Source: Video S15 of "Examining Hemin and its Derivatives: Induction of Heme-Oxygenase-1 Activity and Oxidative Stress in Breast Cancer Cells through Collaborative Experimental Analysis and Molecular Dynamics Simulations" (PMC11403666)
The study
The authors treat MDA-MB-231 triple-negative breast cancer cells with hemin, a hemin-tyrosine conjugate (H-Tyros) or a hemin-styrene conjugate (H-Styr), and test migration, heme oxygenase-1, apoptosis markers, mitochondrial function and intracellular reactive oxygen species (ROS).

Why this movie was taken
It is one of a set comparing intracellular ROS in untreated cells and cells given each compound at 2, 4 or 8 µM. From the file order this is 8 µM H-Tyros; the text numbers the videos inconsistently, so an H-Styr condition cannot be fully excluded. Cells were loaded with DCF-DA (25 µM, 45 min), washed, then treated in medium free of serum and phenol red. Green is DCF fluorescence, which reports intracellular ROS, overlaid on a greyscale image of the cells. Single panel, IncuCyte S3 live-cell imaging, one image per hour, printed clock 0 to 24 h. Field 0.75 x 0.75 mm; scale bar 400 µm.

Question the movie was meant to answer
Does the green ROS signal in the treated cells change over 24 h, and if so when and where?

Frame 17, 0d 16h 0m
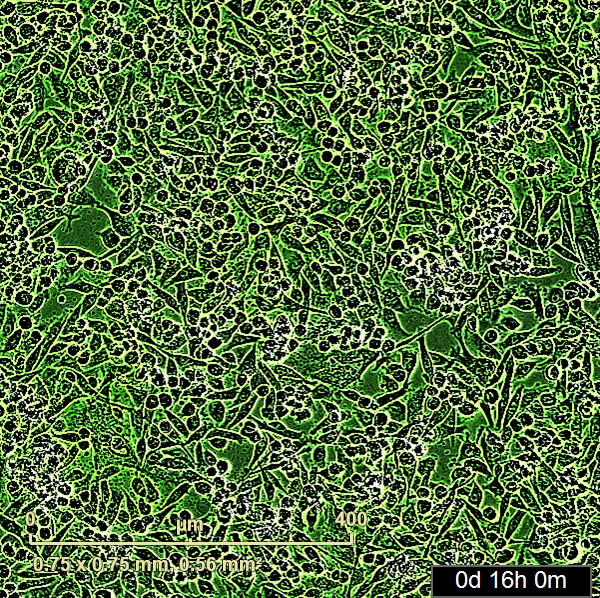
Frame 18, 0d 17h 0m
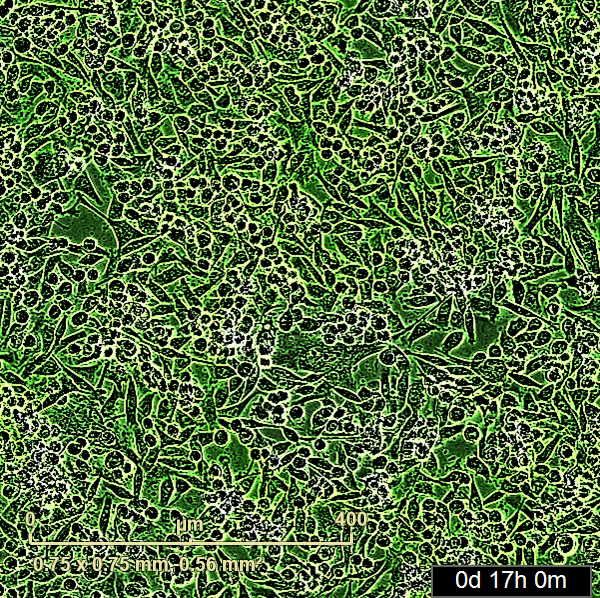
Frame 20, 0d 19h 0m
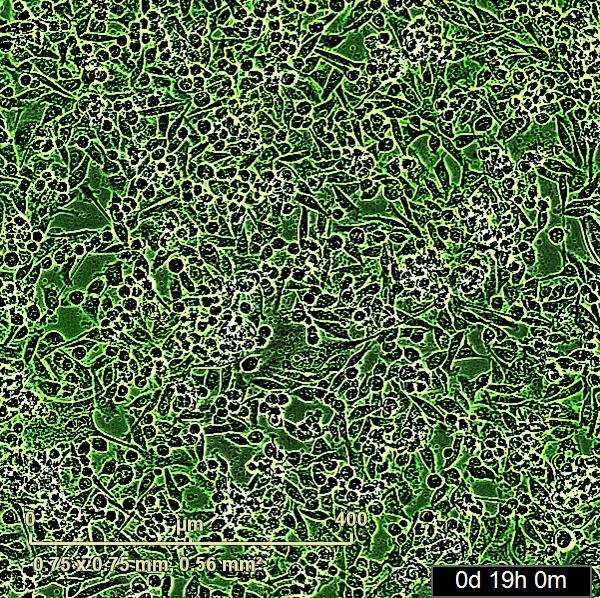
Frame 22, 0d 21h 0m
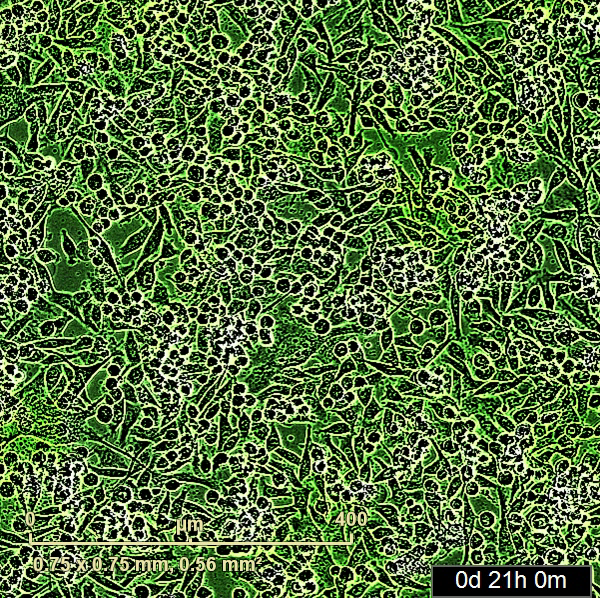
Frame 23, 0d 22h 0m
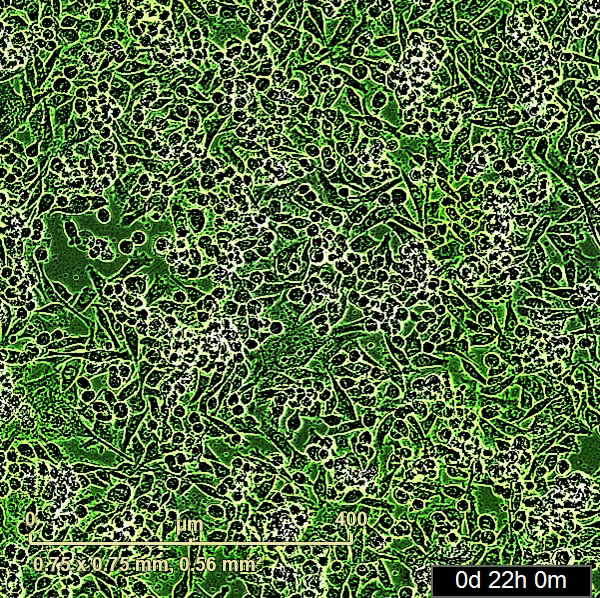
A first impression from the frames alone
DCF repeatedly waxes and wanes over the same flat granular cell, with mottled texture. Seen in frames: signal strengthens here at 16 h, fades at 17 h, returns at 20-21 h, dips at 22 h, rises at 23 h and falls at 24 h. In the close-up it looks mottled across the granules. Established knowledge: DCF is an accumulating and leaky product, so falls need loss, movement or bleaching as well as less oxidation. Inference: possible explanations are episodic oxidation, probe retained in granular compartments, heme- or iron-rich lysosomes catalysing oxidation, or autofluorescent granules. The phase texture could create part of the mottling, and adjacent cells sometimes cross the area.

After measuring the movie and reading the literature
Green over one cell fluctuates; source unclear
The green over one flat, grainy cell really does brighten and dim between hours, but at several peaks the glow spreads over neighbours and a gap, and its grainy look is matched in a cell given no dye, so the movie does not show pulses of oxidation inside that cell, though it cannot exclude that the cell adds some signal.

The first reader saw green over a broad granular cell come and go from 16 to 24 h, with a mottled texture, and suggested episodic oxidation or probe in granules. This is one cell in nine frames, picked because it looked striking, and only a processed overlay is available; the cause cannot be tested directly.

The brightness changes are in the pixels. Corrected for the grey image, boxes following the cell give 30, 5, 4, 21, 28, 17, 26, 37, 21 units, while the field stays at 1 to 8. The 16 h peak, 17-18 h low and 23 h peak survive box shifts; the small dip, at 21 h rather than 22 h, does not in a fixed box. Reversals are no more frequent than at random places.

Does the change belong to the cell? The evidence is divided. At 16, 19, 23 and 24 h, 43-78% of the bright patch lies beyond the box plus a 20-pixel margin, over neighbours and, at 16 h, a gap; at 20-22 h only 14-25% does. The cell is above its ring in 7 of 9 frames, and that excess fluctuates more than in 98% of random boxes, before allowing for selection. Coupling to the ring over these hours is ordinary (r = 0.49, null 0.51). Across the movie, though, 56 textureless gaps are as green as their surroundings (r = 0.80), with the same coupling in all five other movies, weakest in one. Green in this overlay is therefore not reliably intracellular, though some gaps may be thin lamellae.

The mottling is not evidence for granules. Relative unevenness is 0.64-0.77 here, 0.60-0.71 in a granular cell without DCF, and 0.80 in the median random box of this movie. That unlabelled cell is much steadier (hourly change 2.3 against 12.2), so the waxing is probably DCF-dependent, with the caveats of one cell and unknown display scaling.

My reading, about 60%, is that patches of green wider than a cell come and go here and account for most of the change. Their nature is inference. A contribution from the cell's own dye is possible, about 12-15%; oxidation specifically is less likely, because DCF is not a reversible sensor and known leakage from cells (PMC8147027) can lower it without less oxidation.

The paper reports population curves and accumulation, not single cells, granules or patches. Nothing secure is left as new. The use of the finding is a caution: these overlays should not be read cell by cell as intracellular ROS.

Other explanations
1. The cell itself gains and loses DCF (uptake, efflux or oxidation), about 0.15. For: 7 of 9 frames above ring, 98th-percentile fluctuation, confined patch at 20-22 h. Against: wide patches at the 16 and 23 h peaks; cell chosen after the fact. Episodic oxidation in particular, about 0.05: DCF is not a reversible sensor (established knowledge).
2. Neighbouring cells over or under the box, and box placement, about 0.15. For: the cell moves, other cells cross, and a fixed box loses the 21 h dip. Against: the 16 to 17 h drop survives every shift.
3. Probe or iron in granular compartments, about 0.03. Against: mottling not above no-DCF or random boxes. Resolution and clipping prevent a real localisation test.
4. Autofluorescent granules, about 0.02. Against: the one no-DCF granular cell is 7-13 units below its field and steady; n = 1, and display scaling between movies is unknown.
5. Whole-field exposure or focus change, about 0.02. Against: field mean moves 1-8 while the cell moves 4-37.

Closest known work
PMC8147027 (opened), nearest: DCF is poorly retained by hepatocyte lines, about half is lost in 20 min, it appears extracellularly, crosses membranes and co-localises with organelle stain. Same: falls and signal outside cells need no change in oxidation. Differs: hepatocytes, minutes, no patches coming and going. Left as new: nothing secure; at most one cell's unexplained excess over its ring.
PMC9329753 (opened): mitochondrial inhibitors and medium convert the probe without cells. Same: cell-free signal can pass for cellular ROS. Differs: plate reader, other compounds.
PMC11403666 (source, opened): population rise only.
PMC5444866 (not opened, abstract): separating noisy from oscillatory single-cell traces; a caution only.

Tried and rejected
Raw G-B alone was rejected because it depends on grey-image brightness and clipping. Gaps next to this one cell had too few flat pixels in most frames, so gaps were pooled per movie; that tests the movie, not this cell. My first claims that ring coupling is strong and that the patch spills far beyond the cell at every peak were withdrawn after a check. The patch areas in a check counted part of the cell as outside; a check uses a 20 px margin. File 012 is 2 µM hemin, so 010 and 011 were opened as controls. Periodicity was not fitted to nine points. The share of green variance explained by blue (41-48% here, 23-35% in the no-DCF cell) does not decide the mottling. Searches found no report of DCF pulsing in a granular MDA-MB-231 cell; not exhaustive.

